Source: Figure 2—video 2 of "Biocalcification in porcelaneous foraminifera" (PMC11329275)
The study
The authors examine how miliolid foraminifera, single-celled marine organisms with opaque, milky calcite shells, build new shell chambers. They image living Pseudolachlanella eburnea with fluorescent dyes and, separately, examine fixed, broken specimens by scanning electron microscopy.

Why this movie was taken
It is one of several live dye experiments, done on individuals selected because they were forming a chamber. The specimen was incubated with the membrane dye FM1-43 (listed as 1 µM, 24 h) and filmed by confocal laser scanning microscopy. Red is FM1-43 fluorescence (excitation 488 nm, emission 580–620 nm); the dye marks the cell membrane and any membrane taken in from it, leaving other internal vesicles unstained. The grey image appears to be transmitted light, though the paper does not say so. Single panel; 84 images over 433 s, about 5 s apart; no clock is printed. Scale bar 10 µm. The rounded objects at lower right are not identified in the caption or by a label.

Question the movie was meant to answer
Where does FM1-43 signal appear in the living specimen, and how does it behave over time?

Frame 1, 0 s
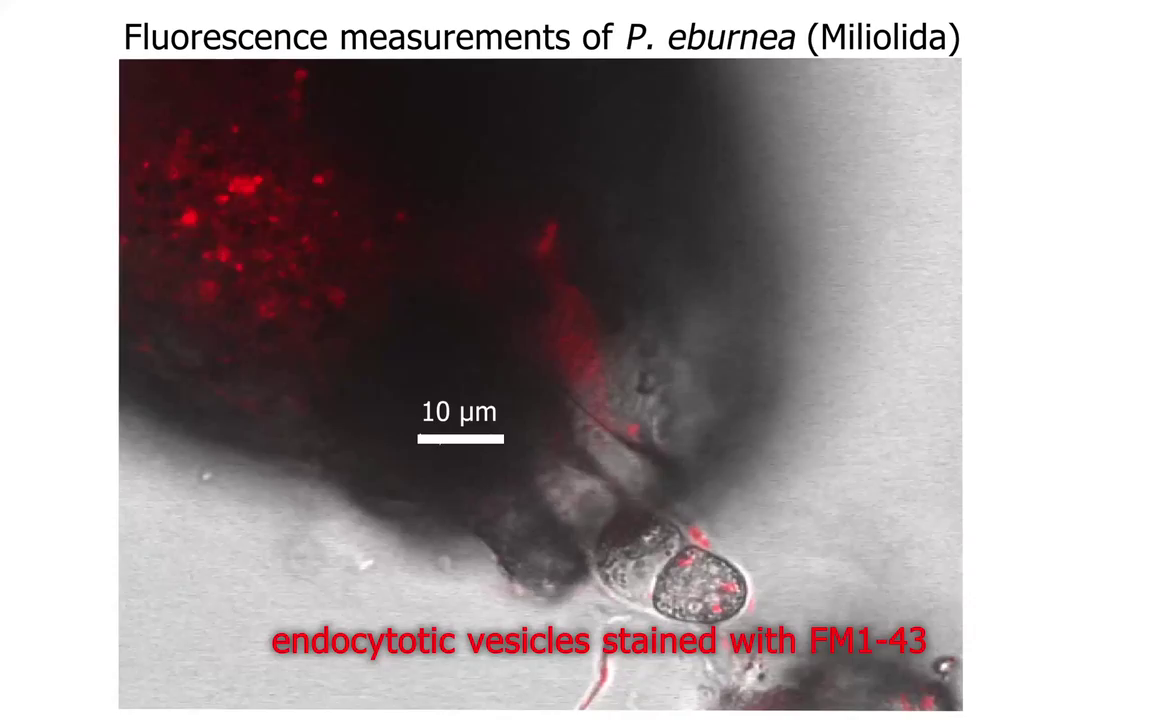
A miliolid foraminifer is a single cell housed in a calcite shell, with cytoplasm that streams inside the chambers and extends through the aperture as thin, granule-carrying pseudopodia. Its plasma membrane can fold inward and pinch off vesicles carrying seawater, a possible source of calcium and carbonate for a new chamber. FM1-43 inserts into the outer leaflet but does not readily cross the membrane, so it should enter the cell mainly by endocytosis. The movie asks where that internalised membrane lies and whether it moves.

After the listed 24 h incubation, the cell already holds much labelled membrane. In the cytoplasm, many compartments about 1–2 µm across, some clumped, sit in a fainter haze, consistent with endocytic vesicles, though such a long load would also reach recycling and digestive compartments. Small dark gaps between them could be unstained vesicles or other organelles. The shell scatters light, so dark regions need not lack dye.

A diffuse labelled strand runs toward the rounded, granular bodies outside, a very faint labelled band spans the roughly 20 µm between it and the cytoplasm, and a labelled thread extends beyond the bodies; all three are probably cytoplasm or pseudopodia, with the band seen poorly through the shell. The rounded bodies, one about 11 µm wide with labelled spots, might be algae or other protists. One frame cannot show uptake, transport or calcification.

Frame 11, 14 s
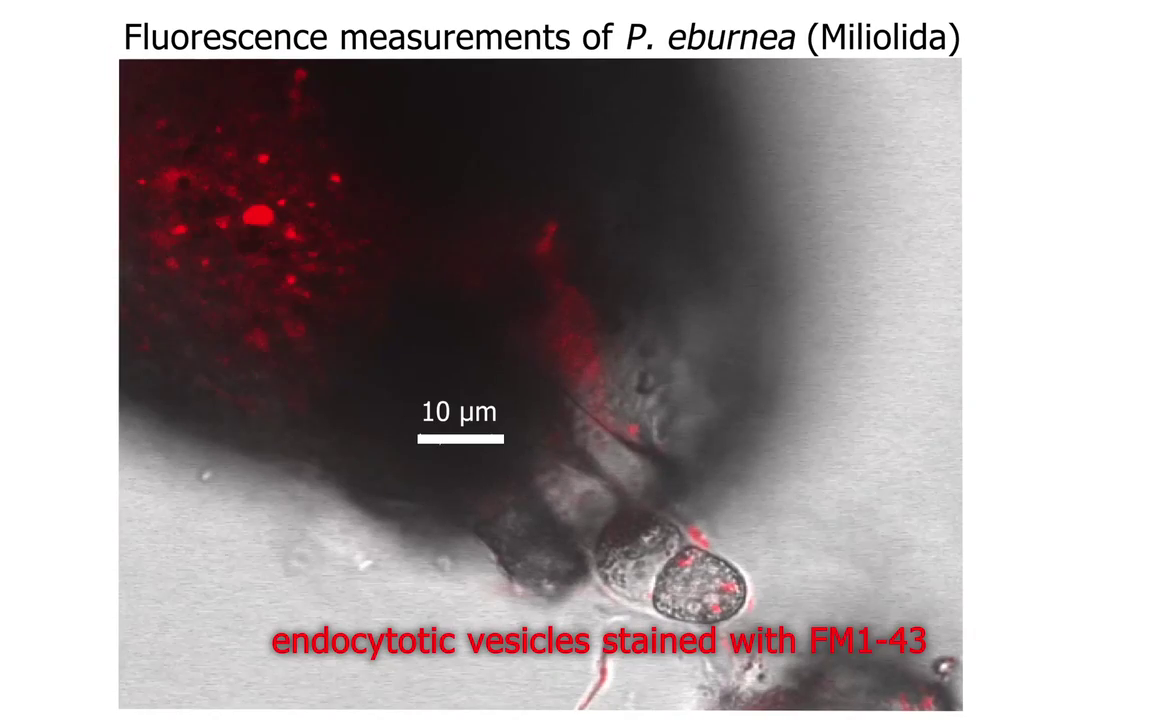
The cytoplasm inside the shell is actively moving, carrying its labelled compartments with it. Within seconds their pattern rearranges, while the shell edge, the strand, the outside thread and the rounded bodies hold still, so the whole specimen has not drifted. If the large, smooth, strongly labelled body seen by 7 s is the same one at 14 s, it has travelled about 4 µm, at least roughly 0.6 µm/s. That is fast for diffusion of a body about 3.5 µm wide, and fits cytoplasmic streaming or motor-driven transport. In other foraminifera, microtubules carry organelles; the tracks and motors here are not visible.

This large body appears close to where an irregular clump lay at the start. The clump may have fused, rounded up, or been replaced by a compartment entering the focal plane; one optical section cannot separate these. Its brightness therefore need not mean fresh endocytosis. Unlabelled dark gaps also shift, suggesting that other organelles move in the same cytoplasm.

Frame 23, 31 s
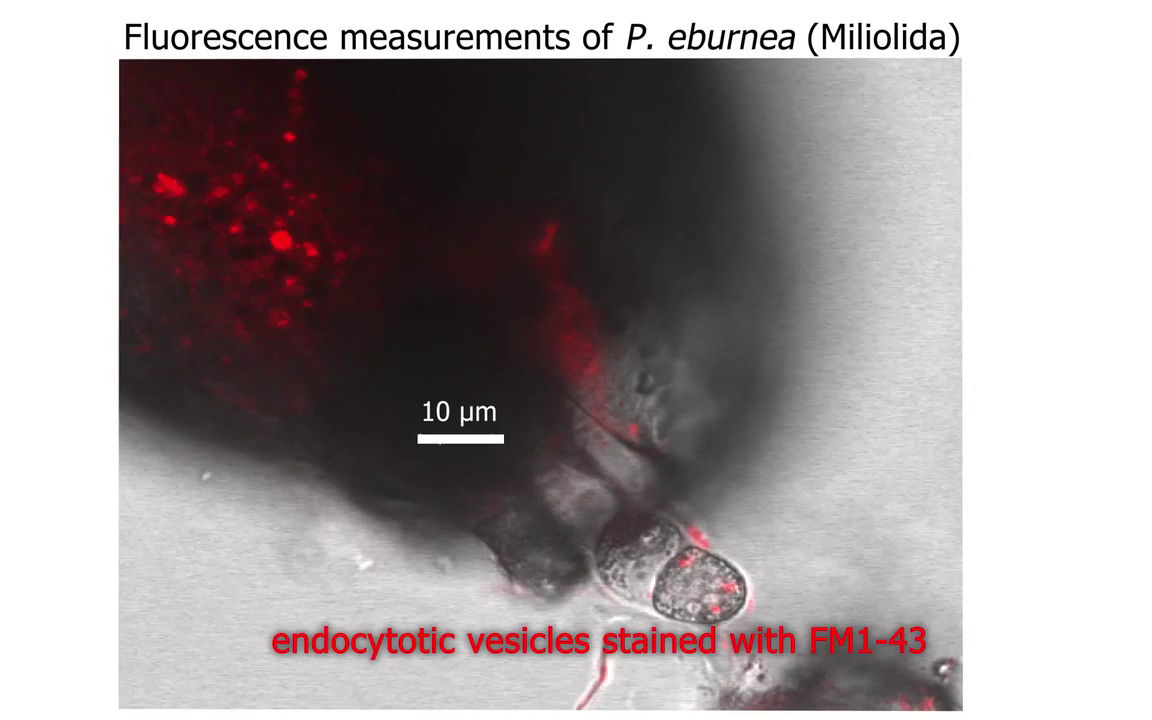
The cytoplasm drifts mostly one way, carrying many labelled compartments together, while at least one compartment goes against it. The large body shifts about 4 µm, roughly toward the outside bodies, in two steps by 31 s, and its neighbours move with it by about 1 to 2 µm in the second step. A small compartment about 12 µm away appears to go the opposite way, about 2.4 µm between 24 and 31 s, or roughly 0.3 µm/s if it is the same one. That is more than uniform streaming: either a counter-flowing stream lies beside the main one, or this cargo is pulled along its own track. The pattern is identical from 14 to 23 s, probably a repeated image, so it is not evidence that transport paused, and speeds are approximate.

The large body's profile narrows from about 3.5 to 2.5 µm, through deformation, membrane loss or leaving focus. A clump farther from the strand brightens, perhaps by gathering vesicles or entering focus. One faint body now looks ring-like, as expected if FM1-43 lines a vesicle around an unstained lumen. The strand and outside bodies stay put.

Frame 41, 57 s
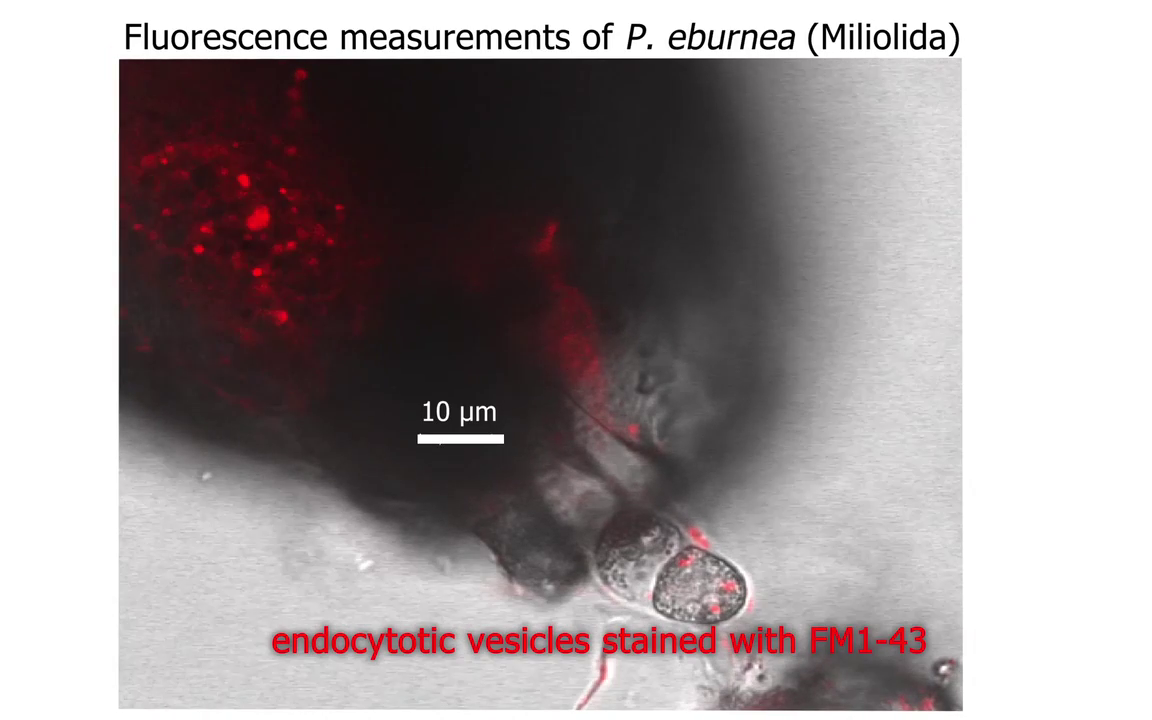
The cytoplasm now carries the large FM1-43-labelled body back, away from the outside bodies, so its transport is bidirectional rather than a steady delivery toward them. It retreats about 3.6 µm by 57 s, averaging near 0.14 µm/s and moving farthest in the last step. Compartments within a few micrometres of it shift about 1 µm the same way by 40 s, so a piece of cytoplasm is turning together. The ring-like body, roughly 10 µm away toward the shell edge, stays within about 1 µm of its position while brightening unevenly, if it is the same one, so the backflow is uneven across the cytoplasm. Reversal suits an oscillating stream or motors switching direction on tracks; neither is visible. Each image is held on screen, with new patterns only about every 7 to 10 s, so speeds are averages over those gaps.

The clump farther from the strand loosens from 40 s and leaves small puncta, probably through dispersal or loss of focus. The large body becomes lobed near an elongated neighbour at 48 s. By 57 s that neighbour is not recognisable, and a separate bright compartment lies about 5 µm off on the other side of the body, so passing contact or a focal change fits better than fission. Dark round gaps persist within labelled cytoplasm, consistent with unstained organelles or vesicles.

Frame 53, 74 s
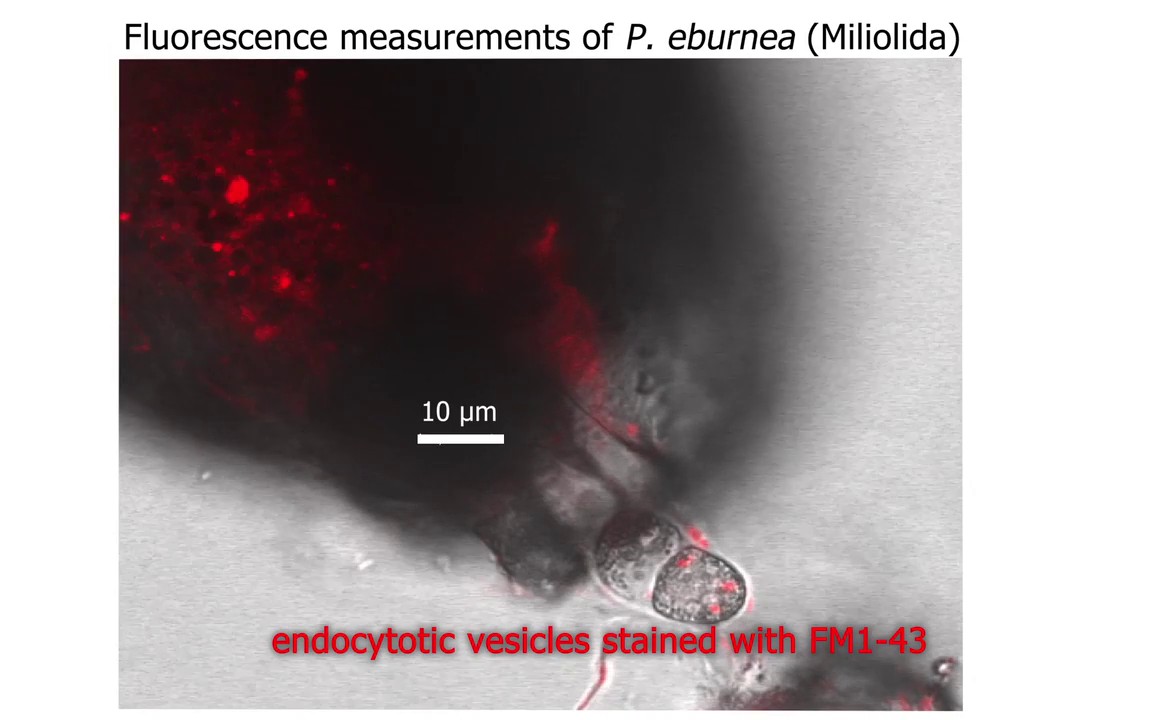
The cytoplasm now streams more coherently: several neighbouring FM1-43-labelled compartments shift together, away from the outside bodies and deeper into the shell. The large body covers about 4 µm by 74 s, in two similar steps (roughly 0.25 µm/s), continuing its retreat. If identities hold between updates, a compartment nearer the shell's interior goes about twice as fast, while clumps on the side nearer the shell edge lag. Dark round gaps appear to shift with them. Shared direction with graded speed suggests a shearing stream carrying stained and unstained organelles together, probably driven by the cytoskeleton, though motors on parallel tracks could look similar.

The compartment beside the large body is gone by 65 s, just as that body looks broader; by 74 s it has narrowed again, so fusion, overlap or a focal change all remain possible. A beaded labelled row at the margin of the cytoplasm and the outer strand stay put, so the streaming is local.

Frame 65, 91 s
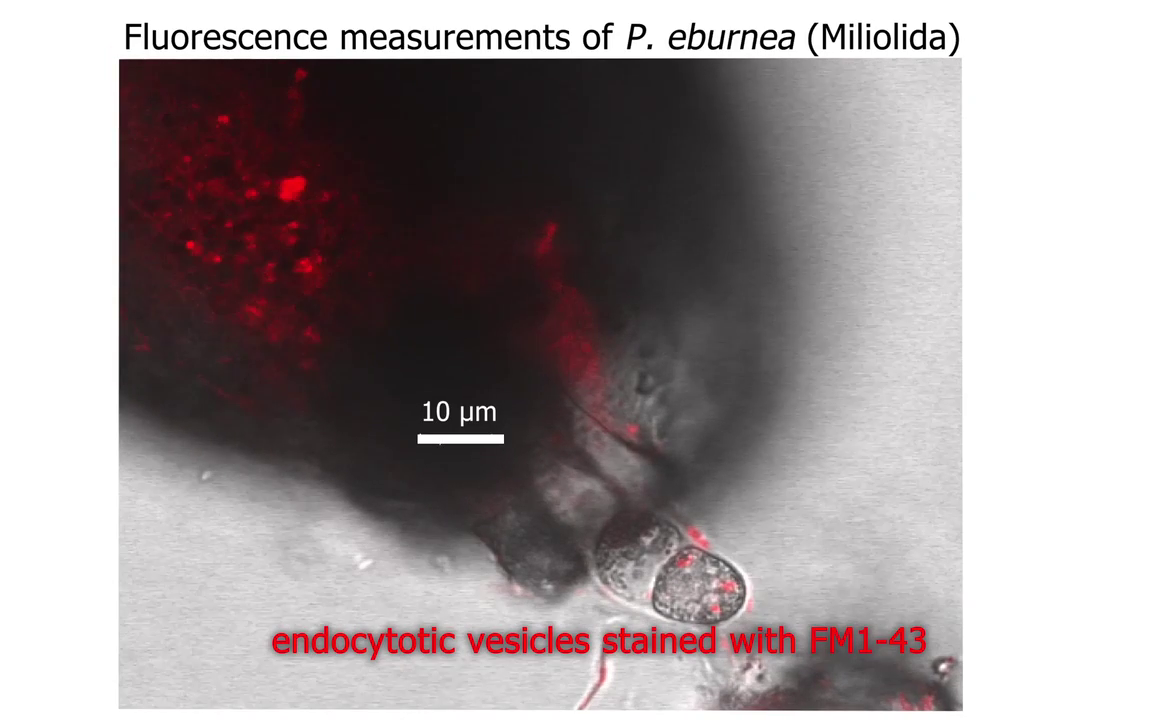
The cytoplasm has reversed again: the large FM1-43-labelled body now travels back toward the strand side, about 6.4 µm by 91 s. It speeds up, covering roughly 2 µm in the first update and 4.5 µm in the next (about 0.5 µm/s). Deeper in the shell, a small bright compartment, if it is the same one throughout, goes about 3 µm the opposite way, while a clump nearer the strand shifts about 3 µm in a direction closer to the large body's. The shared stream seen by 74 s was therefore short-lived. Shearing counter-streams or a turning eddy could produce this, as could motors pulling cargo both ways along separate tracks.

The large body looks rounded at 82 s and angular, with a lobe, at 91 s, probably deformed by the flow or overlapping a neighbour; fusion is not shown. Dark gaps remain among the moving compartments, while the beaded row and outer strand stay put. The cell is thus repeatedly redistributing membrane already inside it, and this interval gives no sign of net delivery to a calcification site.

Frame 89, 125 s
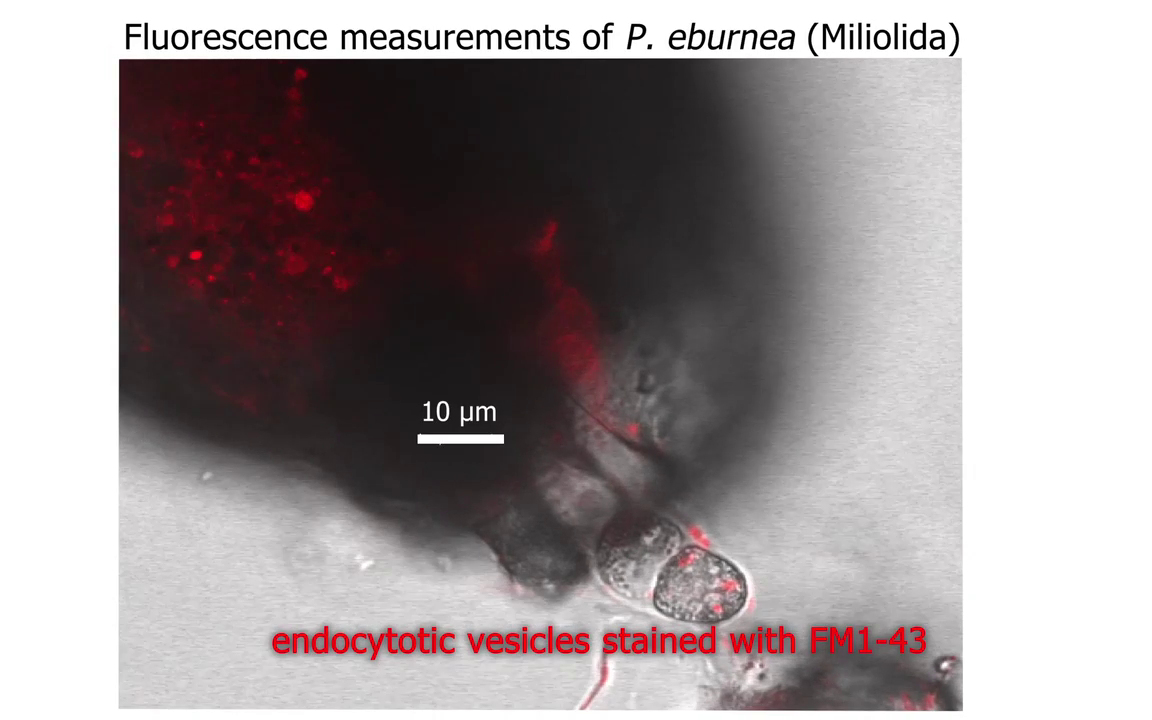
The cytoplasm now seems to carry labelled compartments through the depth of the optical section as well as across it. The large FM1-43-labelled body moves about 2 µm toward the strand side by 102 s while dimming and becoming ragged, and by 113 s only a faint patch lies near its path. A bright body appears about 3.5 µm from that patch at 119 s and is rounded, about 2 µm wide, at 125 s. It could be the same body returning to focus or a different one. A small bright compartment deeper in the shell stays bright and within about 1 µm until 119 s, so neither bleaching nor a focus change across the whole specimen readily explains the loss. Release of its membrane is possible but unsupported.

Clumps nearer the shell edge also fade and do not clearly return. At 113 s many dark round gaps, roughly 1–2 µm wide, stand out in the labelled haze, consistent with abundant unstained vesicles or organelles sharing this cytoplasm; their contents remain unknown. The beaded row and outer strand hold still.

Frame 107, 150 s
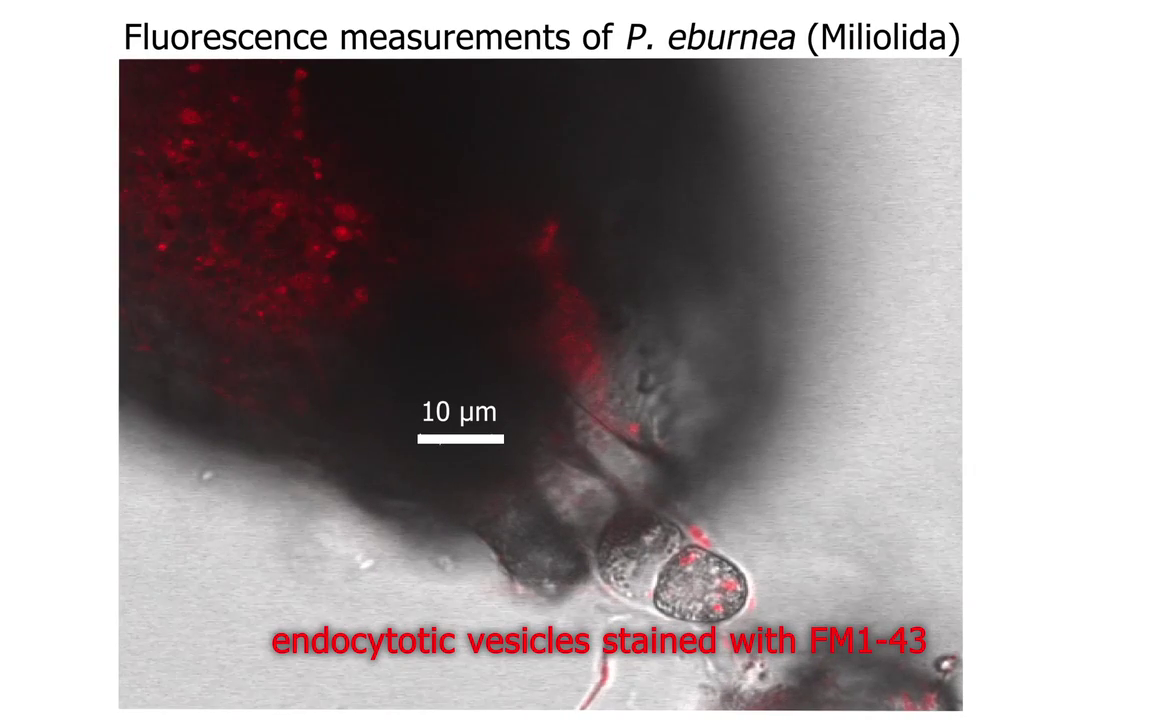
The cytoplasm is again streaming coherently, carrying labelled compartments away from the outside bodies and deeper into the shell. The bright round body covers about 3.5 µm by 133 s and 4 µm more by 142 s, near 0.5 µm/s. The small bright compartment deeper in heads broadly the same way, at about a third to two-thirds of that rate. This graded, shared motion again fits a shearing stream, so the cytoplasm alternates between coordinated flow and mixed movement. A body farther along the path at 150 s would have needed roughly 1 µm/s to get there, so it may be a different one.

At the strand-facing margin, faint patches give way by 142 s to several bright compartments, which then shift about 2.5 µm with the stream. They probably rose into focus or arrived from nearby; fresh endocytosis is not shown. Small puncta now line the margin below the beaded row, whose upper beads stay fixed, perhaps held in a stationary cortical layer beside the moving cytoplasm. The outer strand does not visibly deliver or receive compartments.

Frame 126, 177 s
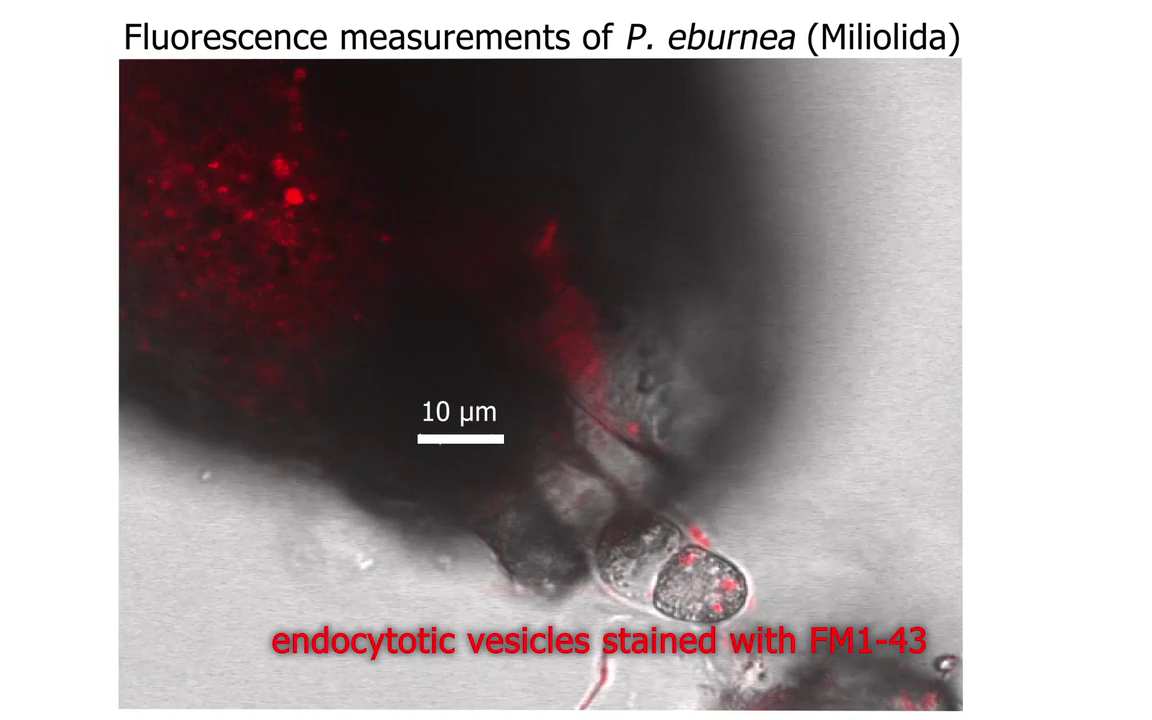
The cytoplasm keeps streaming away from the outside bodies, making this the most sustained run so far. Two neighbouring FM1-43-labelled bodies on the strand-facing margin, if they keep their identities, travel roughly 7–9 µm by 177 s, averaging about 0.3 µm/s and moving faster in the last update. Their spacing varies between about 2.5 and 4 µm, so they are carried together but not rigidly linked. A large compartment deeper in the shell shifts about 2.5 µm the same way by 164 s, then leaves the section or field.

The lower body of the pair brightens, looks angular at 168 s and is round, about 2 µm wide, at 177 s. It may have come into focus or merged with a neighbour; new uptake need not be involved. Clumps nearer the shell edge fade to haze, probably moving out of focus.

Puncta below the beaded row shift and disappear while its upper beads stay put, supporting a stationary layer beside moving cytoplasm. Dark round gaps persist within the labelled cytoplasm, and the outer strand remains still.

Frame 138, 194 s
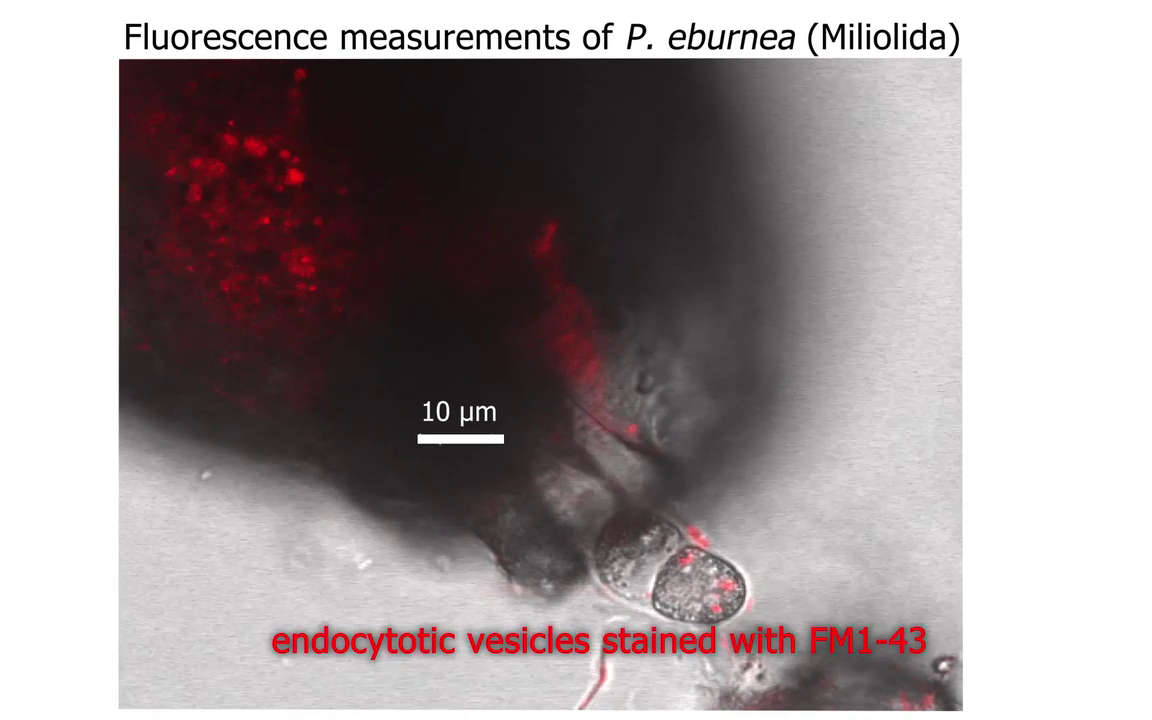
The cytoplasm is now pulling the travelling pair apart, so the stream that carried them is slowing unevenly. Both FM1-43-labelled bodies still move away from the outside bodies, but the round one covers only about 2.5 µm by 194 s (roughly 0.15 µm/s) while its partner covers about 4 µm on a path angled further into the cytoplasm. If identities hold, the gap between them widens from about 4 to 6 µm. This fits shear or a turn in the flow, though different cytoskeletal tracks could also separate them.

Puncta below the pair brighten by 185 s; at 194 s a grainy clump about 3 to 4 µm wide lies slightly closer to the shell edge. It may be those vesicles gathering and moving against the pair, or another group entering focus. Several bright compartments also appear around dark round gaps deeper in, while labelled haze and puncta at the periphery fade. The cytoplasm therefore probably moved through the optical section, and the brightening need not mean new uptake. The outer strand remains still.

